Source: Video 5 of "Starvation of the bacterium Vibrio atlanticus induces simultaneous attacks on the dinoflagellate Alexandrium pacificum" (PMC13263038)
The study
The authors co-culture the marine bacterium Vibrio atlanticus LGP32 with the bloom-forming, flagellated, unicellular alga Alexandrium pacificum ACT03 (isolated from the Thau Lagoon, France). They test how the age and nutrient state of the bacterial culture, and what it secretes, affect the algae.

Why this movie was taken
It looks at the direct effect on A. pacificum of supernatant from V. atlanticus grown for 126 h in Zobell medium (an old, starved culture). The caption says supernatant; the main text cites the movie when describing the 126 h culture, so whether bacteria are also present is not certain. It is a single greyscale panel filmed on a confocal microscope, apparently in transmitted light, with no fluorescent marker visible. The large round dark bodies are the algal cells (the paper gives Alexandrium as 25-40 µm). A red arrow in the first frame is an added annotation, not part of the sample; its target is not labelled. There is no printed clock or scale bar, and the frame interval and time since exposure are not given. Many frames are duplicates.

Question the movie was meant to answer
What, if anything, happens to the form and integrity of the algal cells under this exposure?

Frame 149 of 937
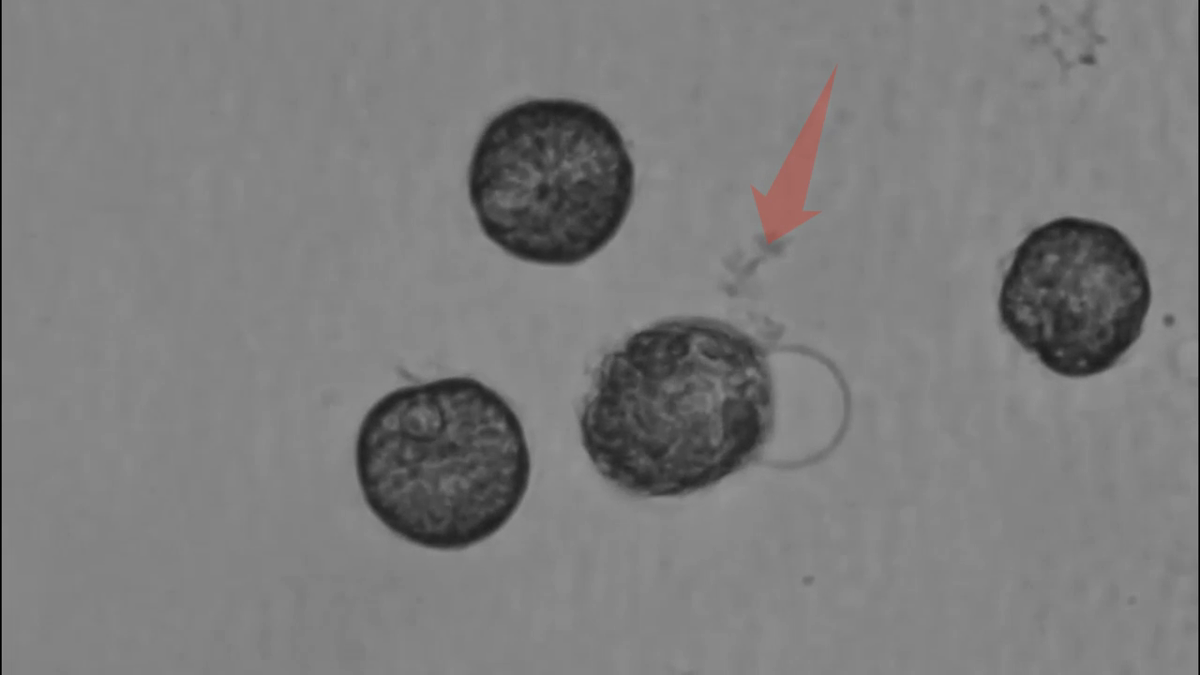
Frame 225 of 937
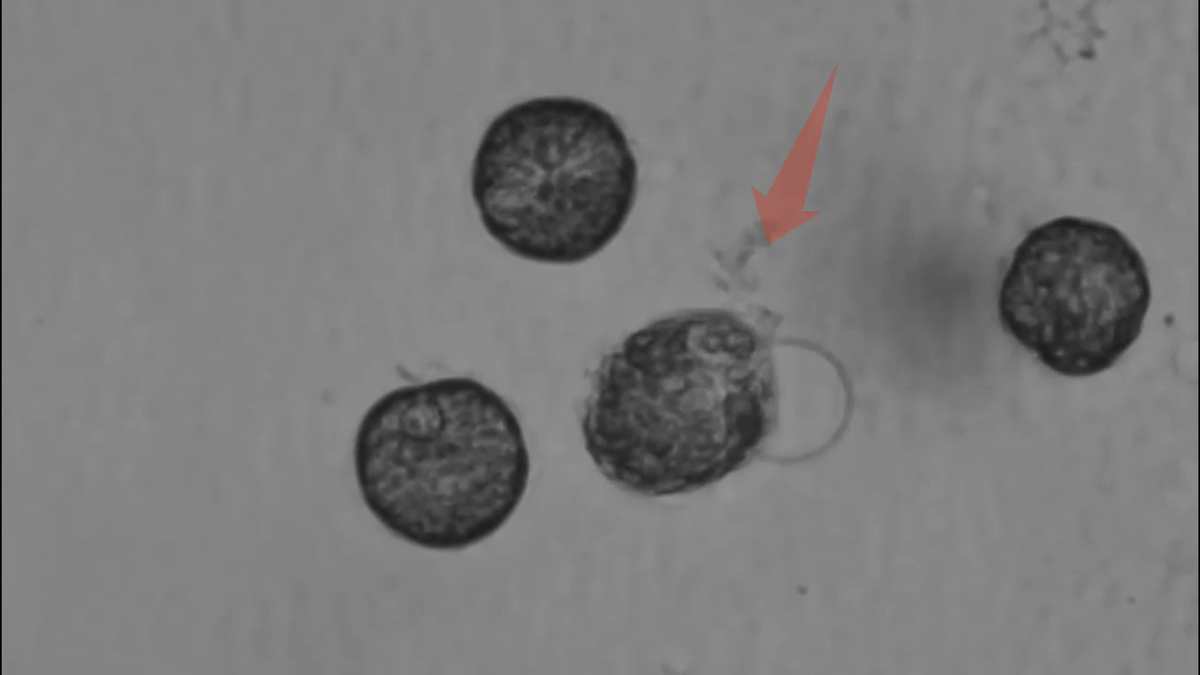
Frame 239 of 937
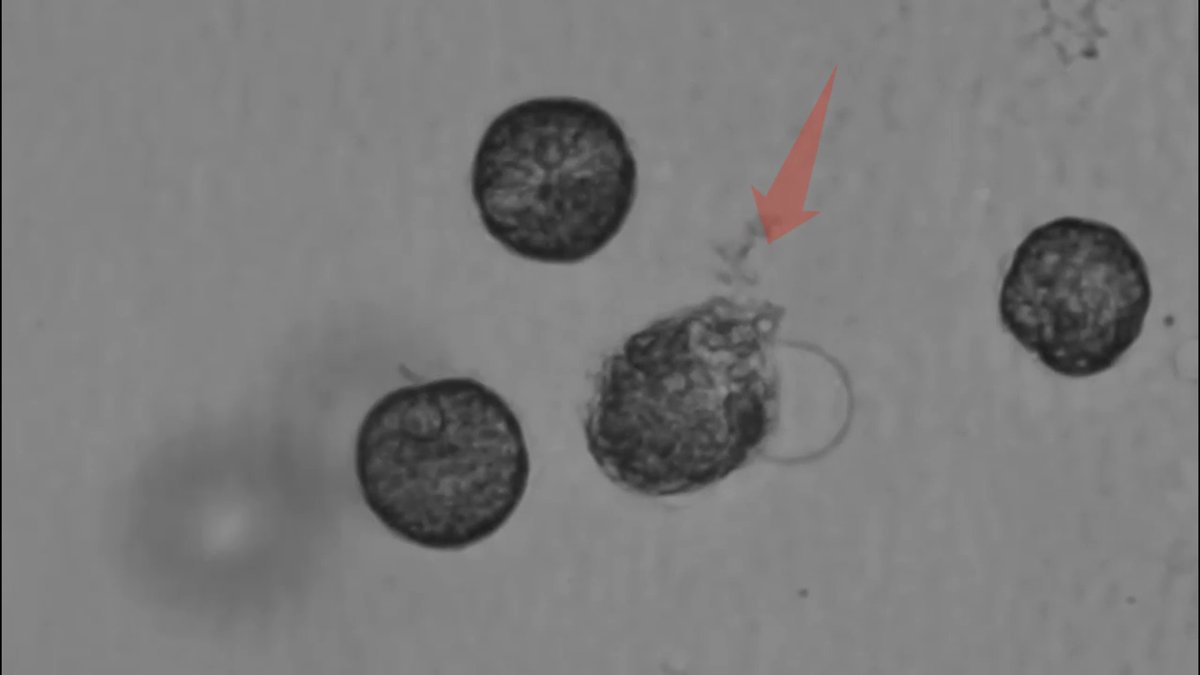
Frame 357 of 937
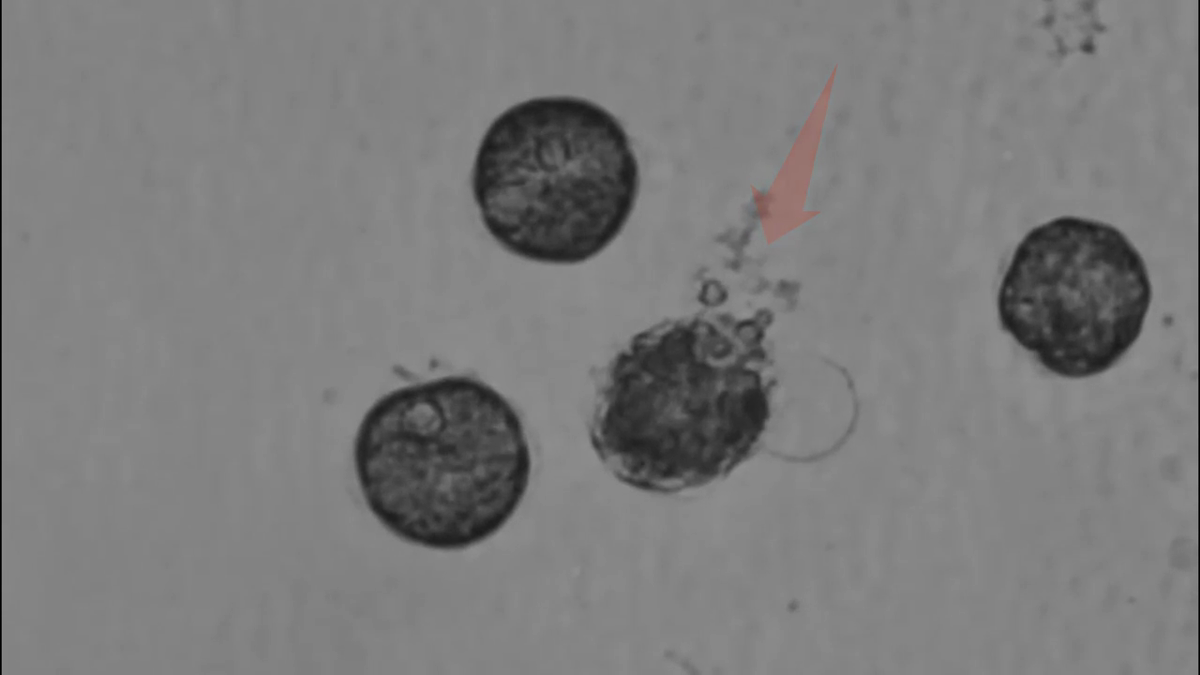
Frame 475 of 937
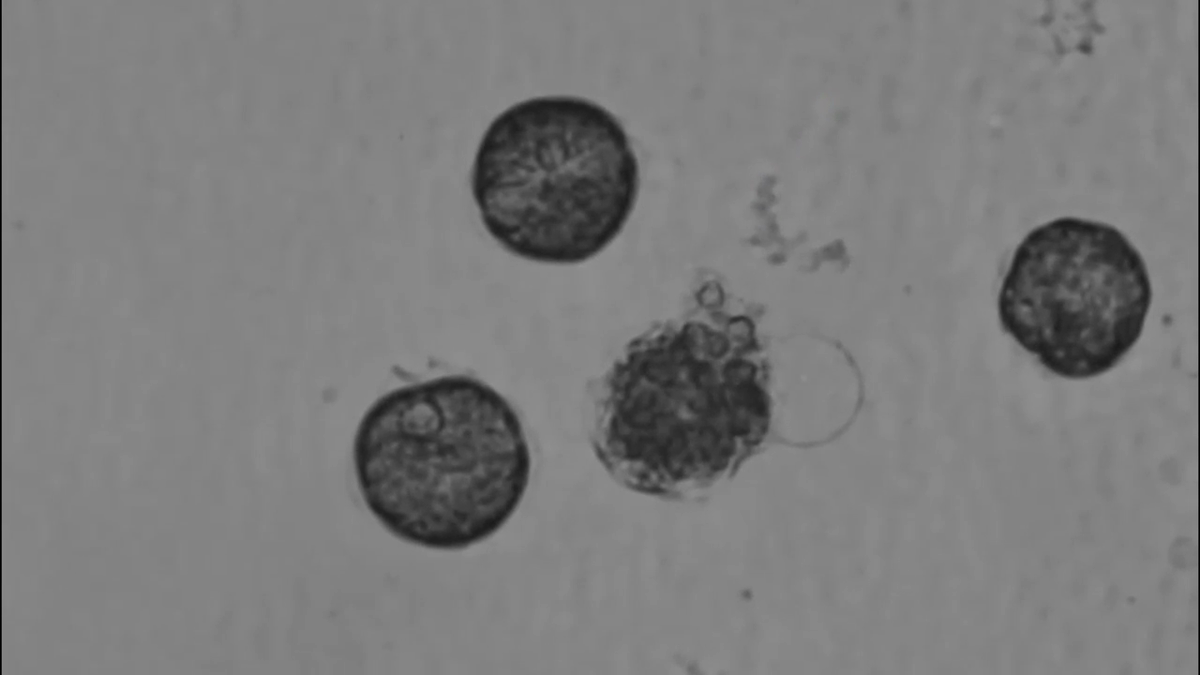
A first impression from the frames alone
Bleb outline fades as the cell opens, yet the bleb does not deflate. Seen: the bleb edge is clear around frame 268 and much fainter by about 348-375, the period when vesicles leave the nearby breach. The bleb stays round and neighbouring edges remain sharp. Inference: the refractive index difference across the bleb wall falls, so its solutes may be equilibrating through the cell body or through a newly permeable wall while its shape is kept. That would make the bleb a leaky but mechanically intact compartment. A local height change of the bleb could also reduce contrast.

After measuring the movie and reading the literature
Bubble on one dying alga loses contrast
In one filmed alga, the clear bubble on its side lost the brightness difference between its inside and the seawater while the cell broke open, yet stayed round until it burst much later; whether its contents leaked or it only shifted in height was not tested.

This rests on one bleb, on one cell, in one movie, and the decisive tests (z-stack or phase image, tracer, clock) cannot be run on these files. The mechanism is therefore inferred.

As an Alexandrium cell dies it carries a large, clear, round bleb. The first reader saw its outline fade while the cell opened beside it and proposed a leaky but intact compartment.

The fade is real but modest. Rim depth falls from 20.5 to 17.4 grey levels by frames 300-330, about 15%, then partly rebounds to 19.0 at 350-375 before falling to 14.5 by frame 600. What makes the bleb look faint is a second change: its interior starts 4.3 levels brighter than the medium and ends slightly darker, half the change being reached at frame 333. Seven of seven empty places stay flat within about 0.9, and two of three neighbouring cells keep their edges; the third softens by 12%. A change across the whole field is unlikely.

The bleb stays round. Its radius dips 8%, but it protrudes further while its neck narrows, so the visible cap changes by only -6 to +4% over five thresholds, then grows by about a quarter. If a hidden part continues over or under the cell, the full sphere would instead lose about 22% and recover. It bursts between frames 803 and 809.

My best reading, at about 50%, is that the interior's refractive-index excess is lost by dilution or escape of solutes as the cell opens. For it: the excess mostly stays lost when radius and rim width return. Against a fully leaky wall: the later swelling and the burst. I do not claim an entry front, because although the breach-side half fades first, finer sectors are not in order.

Height or tilt, about 33%, is not excluded. The bleb moves as the cell body rolls, its radius and interior change together (r = 0.41), and simulated constant-content spheres shifted by several micrometres give similar interior, rim and radius changes. They also predict bright fringes that are weak or absent here, yet fitting simulated profiles did not separate the two.

No other movie offers an equivalent. The paper reports vesicle formation and bursting; Figure 3C1 shows one bright vesicle, and the supernatant supplement plots motility only. The nearest paper opened shows contrast loss in permeable synthetic vesicles. What is left as new is a candidate case, not a principle.

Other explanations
1. Local height or tilt change of the bleb, about 33%, not excluded. FOR: the centre moves (x 789 to 807, y 403 to 386), rim width falls 7.8 to 6.5 px, the fade is lopsided. In wave simulations constant contents (dn 0.01, no membrane term) shifted from +4 to -2 um give interior +3.0 to -1.3, rim 19 to 13.6, apparent radius 58 to 53.5 px, near the data. AGAINST: those settings predict bright fringes of 12-18 grey levels; observed at most about 5 inside and 3 outside before, and 1.5 after. Interior does not recover with radius and width. The simulations fit no epoch well (best rms 1.3-3.0 in most), so neither side is decisive.
2. Geometry: the bleb stands further clear as the neck narrows, withdrawing a halo cast by the dark cell, about 10%. FOR: the bright band beside the cell vanishes. AGAINST: the outer part of the bleb fades too.
3. Real volume loss, about 5%: only under the full-sphere assumption; the visible cap is flat within -9 to +4%.
4. Global focus, illumination or compression, about 2%: empty places and 2 of 3 neighbours are flat.

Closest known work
Nearest opened: PMC9780837 (passages): giant lipid vesicles made permeable lose phase contrast as sugars equilibrate. Same optical logic; differs in being synthetic, with known contents, phase contrast and controls. Left as new here: only a candidate case in one algal bleb.
PMC13263038 (passages): same movie; reports vesicle and burst, not the fade or volume.
PMC4304249 (passages): Alexandrium tamarense under bacterial supernatant wrinkles, shrinks and lyses, by electron microscopy; no live bleb.
PMC10657445 (passages): swelling and membrane permeabilization in mammalian necrosis; no bleb optics.
Not opened, abstract openings only: PMC8293990 (swelling and blebbing in astrocytes), PMC3953379 and PMC9024950 (algicidal bacteria on Alexandrium).

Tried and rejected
Circle tracking failed at the movie ends and after bursting; those values were discarded (fixed). Cap volume was rechecked with five thresholds: flat during the fade, but dependent on assuming the bleb ends at the dark cell edge. Later growth is not steady: +13 to +20% at 730-760 with thresholds 90-118, below 641-688. Bright specks in the bleb were not used as a leak test, since they may lie above or below it. Simulated-profile fitting did not separate contents from focus. Top-cell edge values after 740 were dropped because that cell had been pushed away. An entry front is not claimed: fine sectors are not in order.

